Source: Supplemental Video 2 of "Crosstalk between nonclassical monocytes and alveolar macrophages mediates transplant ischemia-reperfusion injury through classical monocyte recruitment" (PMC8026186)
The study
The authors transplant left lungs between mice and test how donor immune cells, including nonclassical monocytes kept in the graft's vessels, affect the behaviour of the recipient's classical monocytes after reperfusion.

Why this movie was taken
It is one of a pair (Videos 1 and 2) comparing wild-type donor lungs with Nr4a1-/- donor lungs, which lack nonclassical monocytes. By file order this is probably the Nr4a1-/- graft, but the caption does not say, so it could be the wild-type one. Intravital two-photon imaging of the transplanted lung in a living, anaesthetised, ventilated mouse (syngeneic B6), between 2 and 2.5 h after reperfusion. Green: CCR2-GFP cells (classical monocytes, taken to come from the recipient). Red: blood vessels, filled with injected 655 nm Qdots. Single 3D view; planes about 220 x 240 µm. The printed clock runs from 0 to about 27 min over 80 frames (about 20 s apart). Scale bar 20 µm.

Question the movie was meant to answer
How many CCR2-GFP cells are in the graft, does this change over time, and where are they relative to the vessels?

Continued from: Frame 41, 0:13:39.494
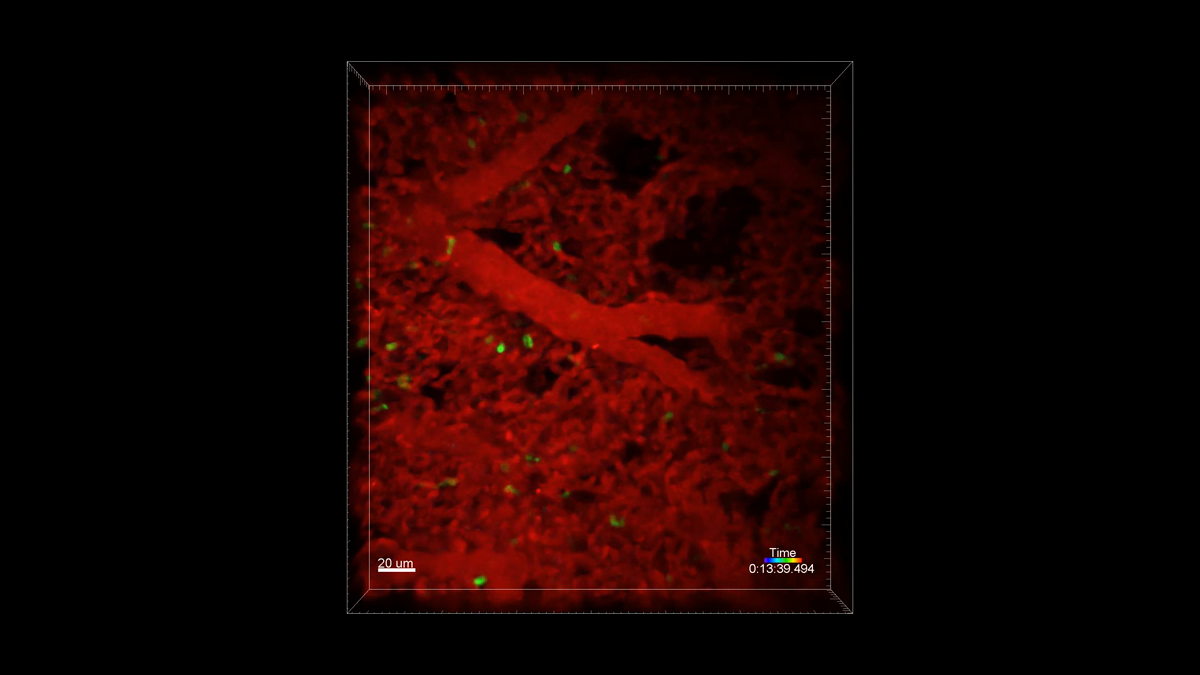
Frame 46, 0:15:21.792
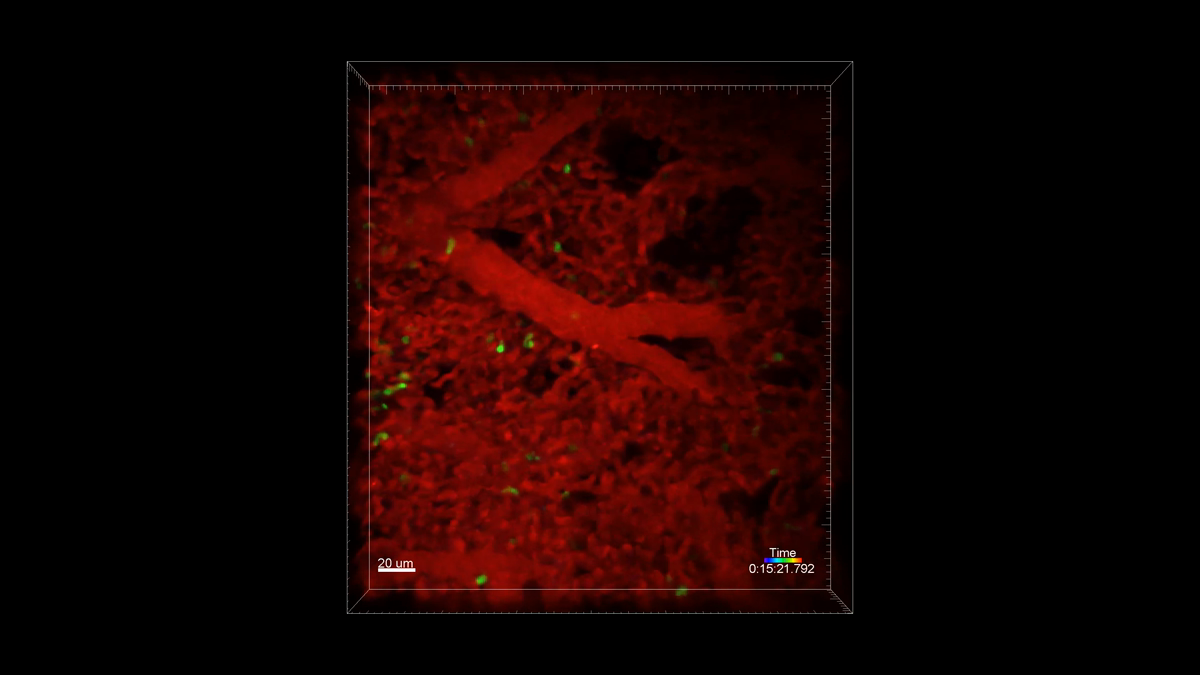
Classical monocytes are gathering locally in the left-hand capillary bed, although the graft as a whole still shows no clear accumulation. Beside two CCR2-GFP cells already there, another appears within 20 s, draws out to 10–12 µm and holds for at least a minute, as if lodged lengthwise in a capillary; two cells end to end are also possible. About 25 µm away, a cell first seen dimly brightens over 40 s and then bends into a hook, perhaps rising from a deeper plane and probing a capillary bend. This grouping could reflect local adhesion or slower flow, but neither is measured here.

Elsewhere, three cells leave the lower bed and one appears near the lower edge, and a cell held at the left margin since the start also goes, so redistribution explains the cluster better than net recruitment. Over the large vessel, a faint signal that had crept about 8 µm over several minutes brightens at 14:20 and is gone 20 s later, as if an adherent cell had been released. The round and branch-point cells hold beyond fifteen minutes, while the round cell's neighbour curves around a dim centre without leaving its site, so retention does not mean inactivity.

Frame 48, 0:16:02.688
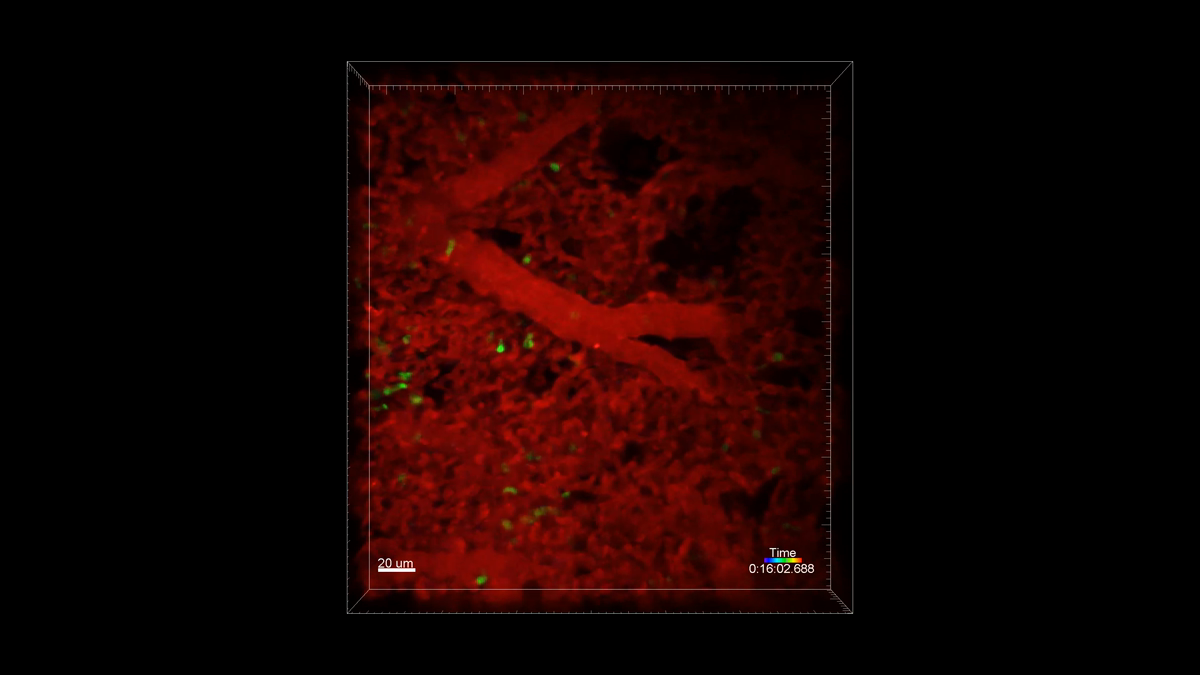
Classical monocytes in this graft are switching from holding to rapid, short relocations within the capillary bed, which redistributes them without clearly raising their number. Above the large vessel, a CCR2-GFP cell appears at successive sites about 11 and then 15 µm apart, each step within 20 s. That is too fast for the crawling seen earlier, so flow is probably pushing one monocyte from segment to segment, though separate cells are possible. Near the upper limb, a cell holds, then turns crosswise and shifts about 6–7 µm.

In the left-hand cluster, the hooked cell leaves within 20 s as another lodges beside the group, about 27 µm away. It may be the same cell, so the cluster could be tightening by relocation. This newcomer starts elongated and then rounds up.

A cell at the lower edge departs, while a round cell and a 15–17 µm curved signal, perhaps two cells end to end, have just appeared in the lower bed. The round and branch-point cells hold beyond sixteen minutes.

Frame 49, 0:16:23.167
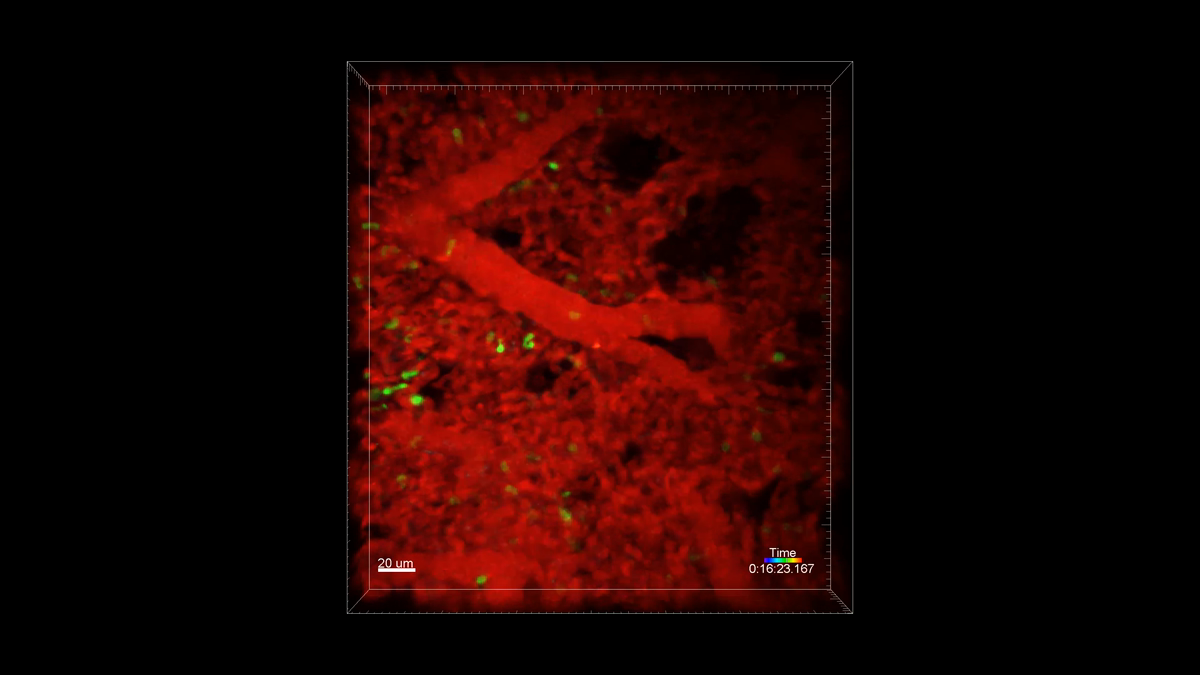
The graft looks richer in classical monocytes here, but the gain is probably not recruitment. Qdot plasma brightens by about a third everywhere and GFP at least as much within one 20 s interval, while airspace outlines shift by less than half a micrometre. A uniform rise in signal level, with at most a slight focus change, is therefore revealing cells that were barely detectable, including several along the left edge.

Losses are more convincing against that brightening. The CCR2-GFP cell that had been relocating above the large vessel is gone within 20 s, as is the round cell in the lower bed, consistent with return to flow. The curved signal there also disappears as a compact cell appears about 13 µm away, perhaps the same monocyte pushed onward, or a replacement.

The left-hand cluster keeps its members, and its upper cell draws out crosswise, probably within a capillary. The dim cell over the large vessel near the fork keeps its site, as it has for minutes, so it is probably adherent rather than passing. The round cell remains fixed; the branch-point cell keeps its place but looks thinner and relatively dimmer, so small depth changes still matter.

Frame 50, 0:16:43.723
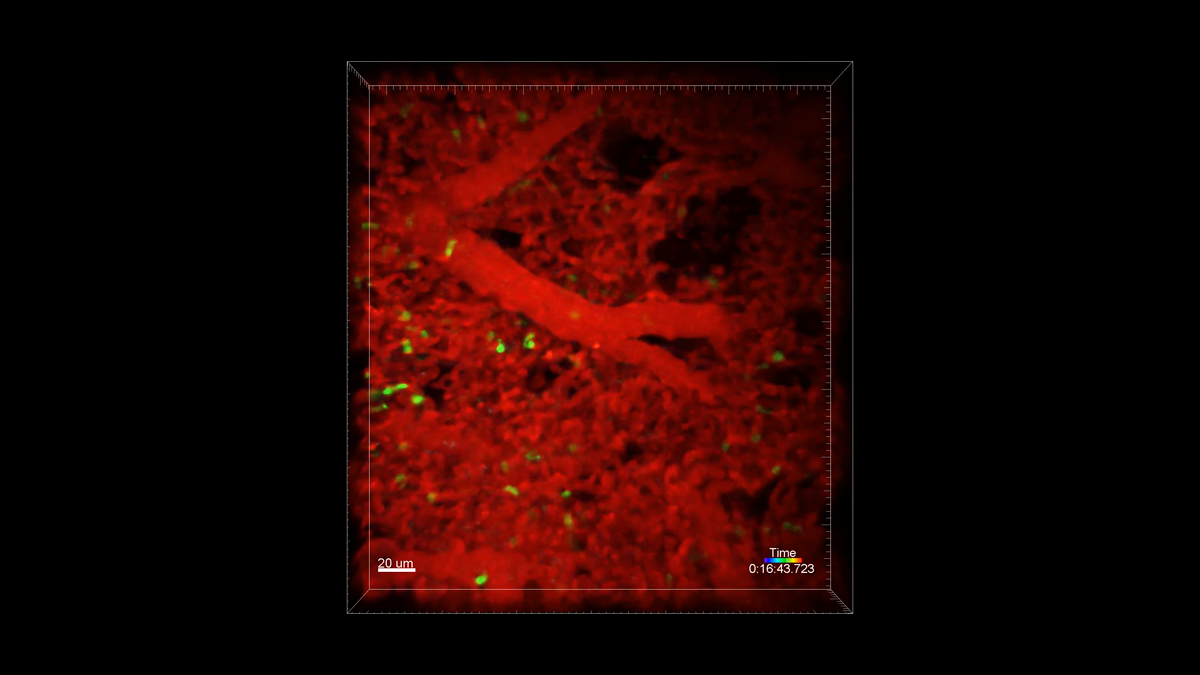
Classical monocytes are dispersing from the left-hand cluster into neighbouring capillary segments, so the grouping noted earlier looks like a temporary pause rather than a stable focus of recruitment. The CCR2-GFP cell that had just stretched crosswise at its upper edge is gone within 20 s, while an upright, two-part signal appears about 15 µm away. This could be the same monocyte pushed onward and squeezed into a new segment, or one or two separate arrivals. Just above, an elongated cell gives way to a rounder one about 9 µm off, again suggesting a hop. The elongated and round members of the cluster stay put.

Near the large vessel's upper limb, the bright cell also leaves, probably released into flow, with only faint signal nearby. The dim cell over the large vessel still holds its long-kept site, which favours adhesion over passage.

Several dim lower-bed cells brighten without moving as the capillary mesh sharpens, so a slight focus change, not new delivery, probably explains them. The round and branch-point cells remain fixed.

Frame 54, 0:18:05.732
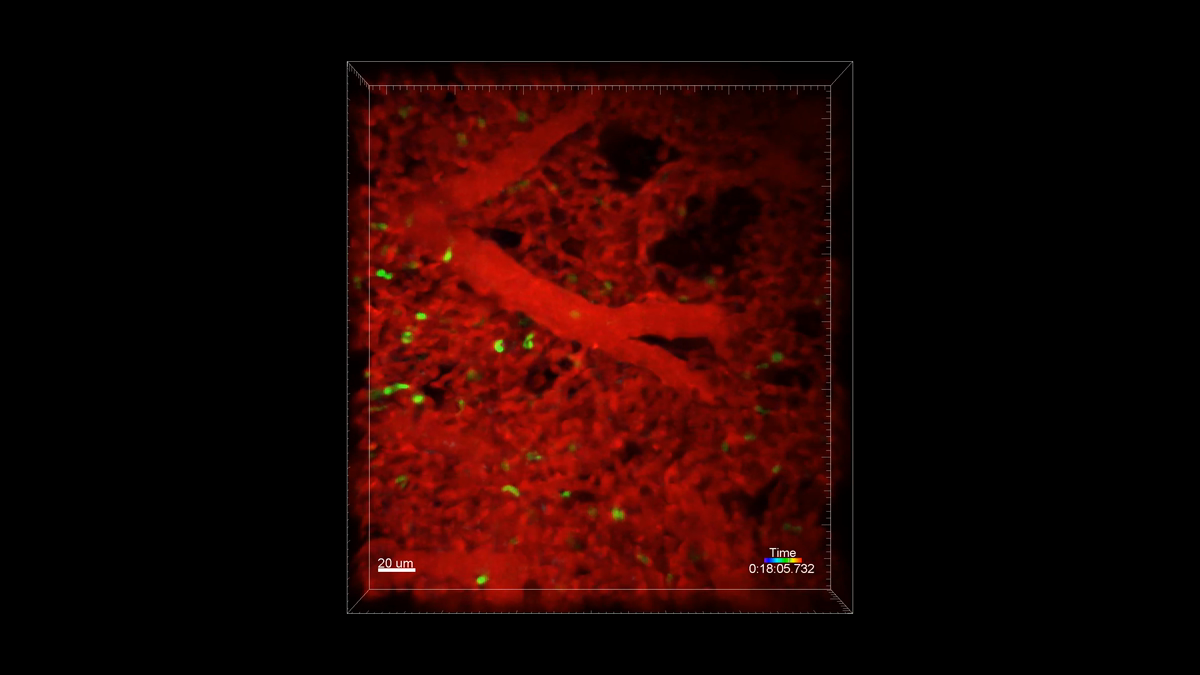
Classical monocytes in the left-hand capillary bed have settled again, so the dispersal noted earlier did not continue. The elongated and round CCR2-GFP cells stay, and the two-part signal creeps about 4–5 µm over 80 s, becoming compact around a dim centre. Just above, a round cell holds for a minute, then gives way within 20 s to a crosswise one about 8–9 µm away, probably a hop. Farther up, a new cell lodges and holds for at least 40 s.

In the lower bed, a signal appears at sites about 11 and then 16 µm apart, pauses and stretches upright, then shifts about 4 µm. One monocyte probably moved in flow-driven steps before lodging, though separate cells remain possible.

The branch-point cell finally shifts 4–5 µm and shortens from about 10 to 8 µm while the round cell stays put, so its retention includes limited movement. The dim cell over the large vessel has now probably stayed on it for about eighteen minutes, nearly still for the last several, which favours adhesion over passage. Overall numbers remain roughly level.

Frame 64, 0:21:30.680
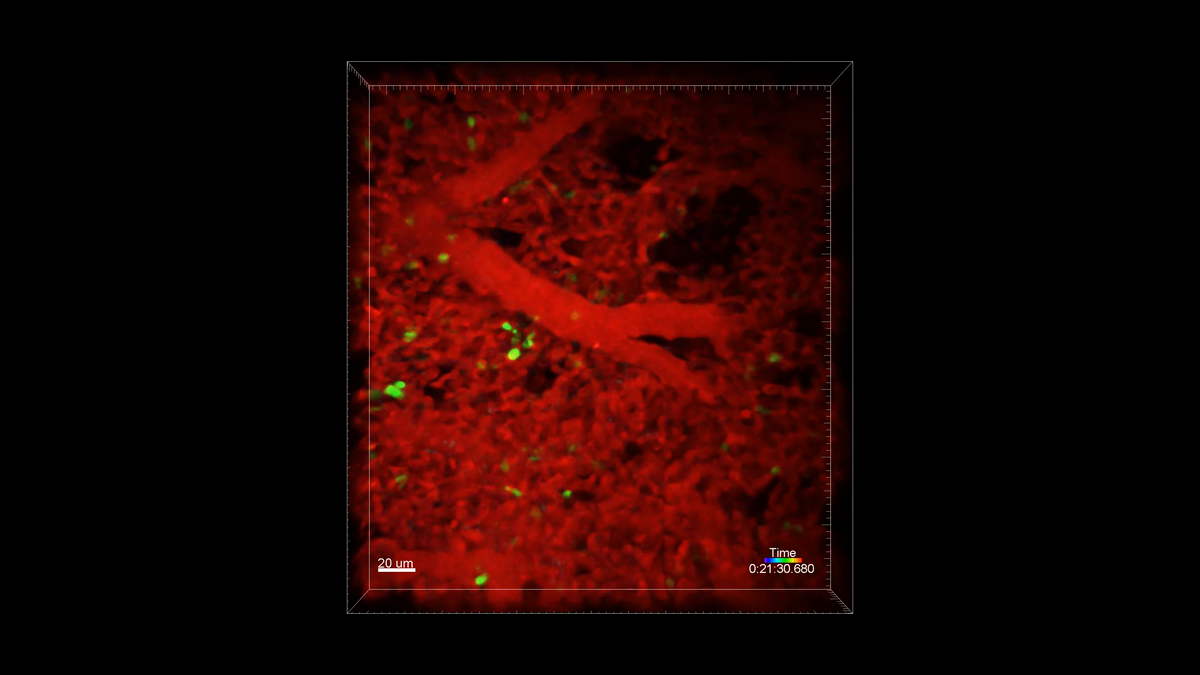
Classical monocytes arrive in a brief wave and then regroup into tight local clusters while others leave, so closer packing here does not mean net recruitment. Bright cells are most numerous at 18:47–19:48, then fall back; three above the large vessel show only at 19:48. The round CCR2-GFP cell below the large vessel, in place for over eighteen minutes, shifts about 9 µm, elongates and then holds, unless another cell replaced it. Its neighbour stays put. Nearby, a dim hooked signal gives way to a bright cell, and a bright round cell then appears about 18 µm away, beside this pair, probably relocating by flow or squeezing through capillaries. A faint signal remains at the old site, so two cells are possible.

In the left-hand cluster, the round member shifts about 8–9 µm within 20 s to abut the elongated one and stays, perhaps sharing a narrow segment or adhesive site. From 20:29 a faint signal emerges at the large vessel's lower margin and slowly brightens, unlike an arrival by flow. By the end, dim cells also show at the margins of two airspaces. The dim cell over the vessel has probably stayed there for over twenty-one minutes. Overall numbers end level or slightly lower.

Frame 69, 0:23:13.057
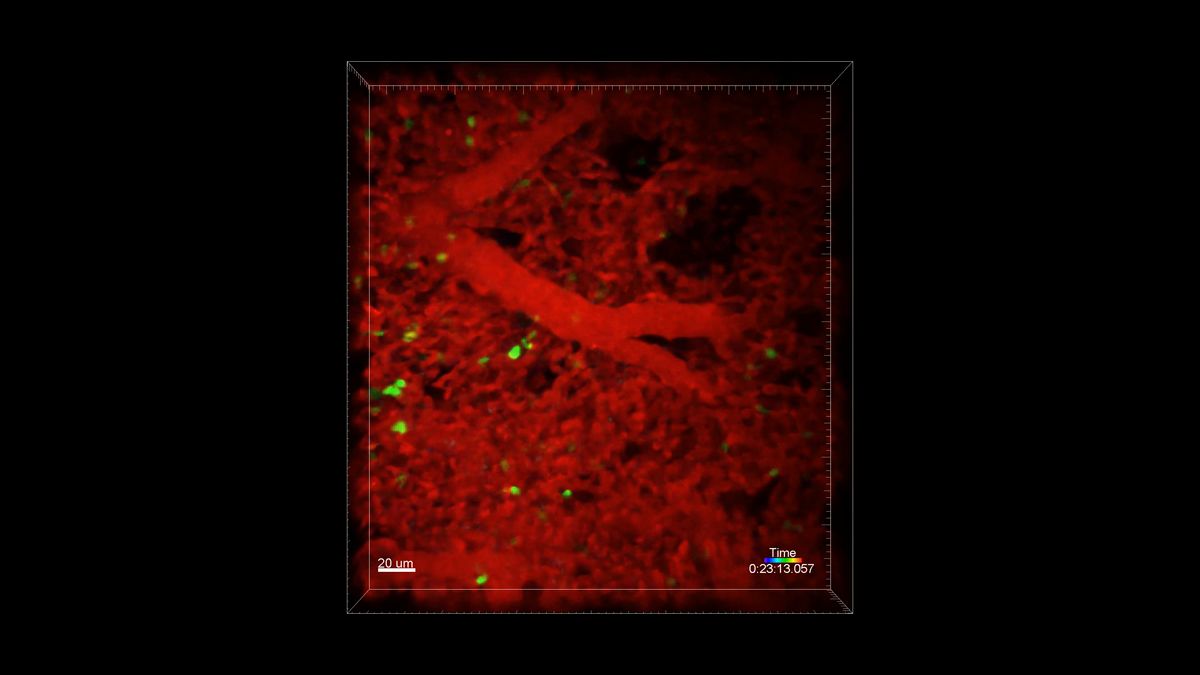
Even the longest-held classical monocytes can be released. The elongated CCR2-GFP cell below the large vessel, probably the round one retained since the movie began, holds until 22:11 and is gone within 20 s. That abrupt loss suggests a return to flow, so its earlier 9 µm shift may have been the start of loosening. Its hollow-centred neighbour thins into a beaded strand reaching toward the large vessel, while the recently arrived bright cell stays and draws into a teardrop beside it.

A replacement lodges about 20 µm below the left-hand cluster: faint at 22:11, bright 20 s later, then held for at least 40 s more. It may have settled from a deeper segment. An 8–9 µm rod close by shows only once, as if squeezing through; it appears just as the elongated cell leaves, but about 70 µm away, so identity is a guess.

A dim cell that showed at an airspace's margin moves a few micrometres inside the Qdot-free outline over about 100 s. It may be leaving the capillaries, but a faintly filled wall above or below could hide a vessel. The abutting cluster pair, branch-point cell and the long-resident cell over the vessel hold. Losses and gains roughly cancel.

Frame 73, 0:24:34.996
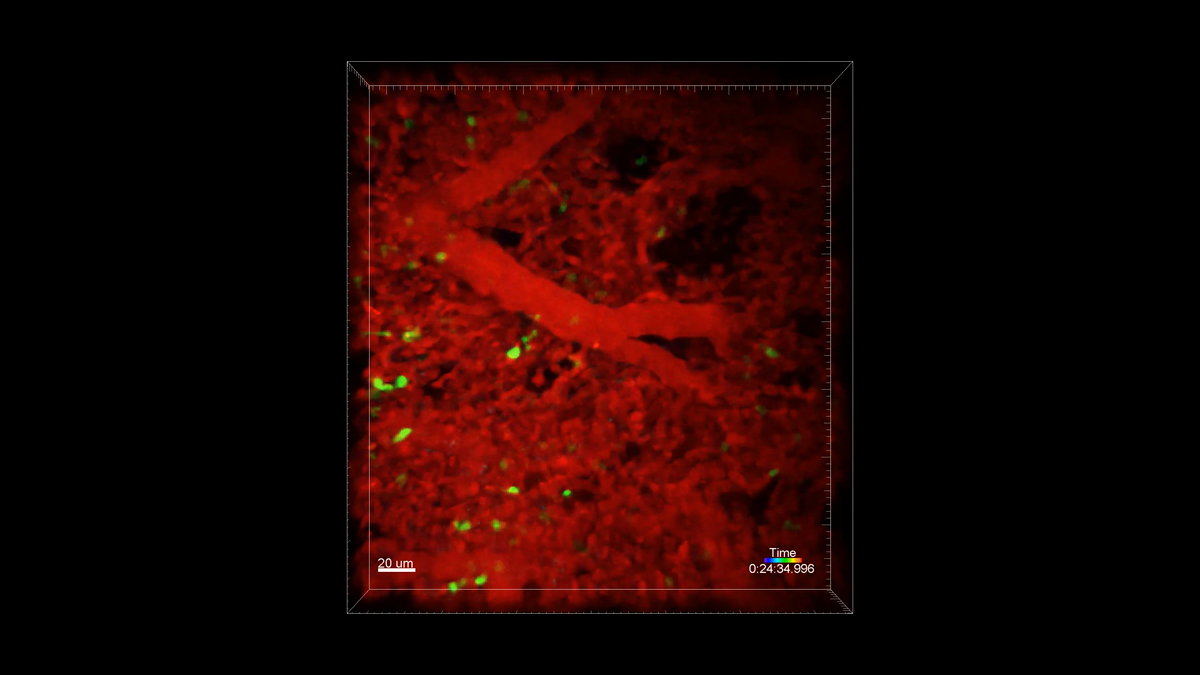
The graft is both taking in more classical monocytes and letting retained ones crawl, with local gains slightly exceeding losses for now. In the left-hand cluster, the elongated CCR2-GFP cell stretches away from its round neighbour over a minute to about 11 µm. Its bulk then moves to the front with a thin tail behind, a net shift of about 7 µm. That sequence fits amoeboid crawling, probably along a capillary, so their contact was not fixed adhesion. The cell below them also draws out to about 10 µm and creeps a few micrometres.

In the lower bed, a cell lodges by 23:54 and holds for at least 40 s. Two more appear within the last 20 s, one beside it and one at the lower edge, too recently to count as retained. Only a small cell left of the bright cell below the large vessel clearly leaves, within 20 s. The cell within the airspace outline now stays put and brightens slightly. The branch-point cell and the dim cell over the vessel hold, the latter probably for more than twenty-four minutes. A GFP-negative, Qdot-bright speck near the vessel's fork has been there since the start with one earlier shift of about 4–5 µm, perhaps an adherent aggregate or a Qdot-laden cell.

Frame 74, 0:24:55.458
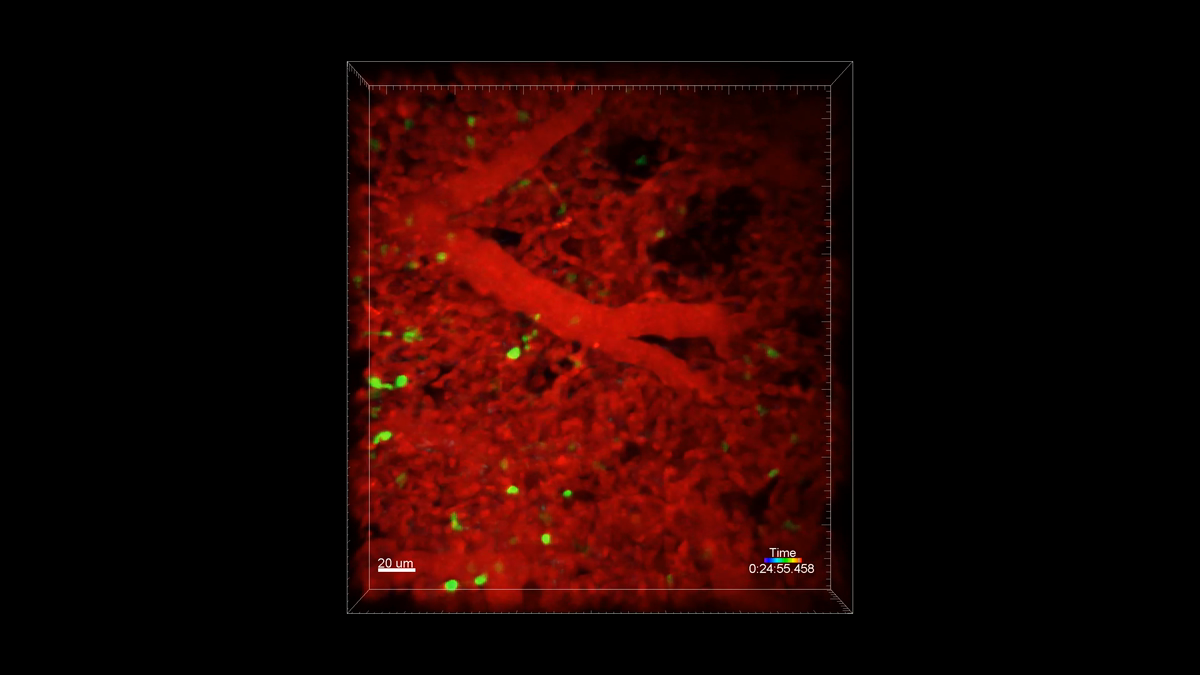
Classical monocytes are relocating between capillary segments, and the small gain noted earlier has not grown. The CCR2-GFP cell below the left-hand cluster had been creeping a few micrometres per minute, but now sits about 10 µm farther left after 20 s, as a compact body with a short tail. That is faster than its earlier crawl, so flow probably helped push it through a narrow segment, although a burst of squeezing is possible. Above it, the elongated cell advances only about 2 µm, still trailing its thin tail toward the stationary round cell.

In the lower bed, one of two neighbouring cells disappears as a round cell appears about 27 µm away, either a flow-driven hop or a separate arrival. The other turns from crosswise to upright, shifting about 4 µm. Both lower-edge cells remain, one rounding up, so the recent arrival there has lodged for at least 20 s. The branch-point cell and the cell over the vessel hold.

A beaded, GFP-negative Qdot streak newly appears above the large vessel, perhaps an aggregate moving during the scan.

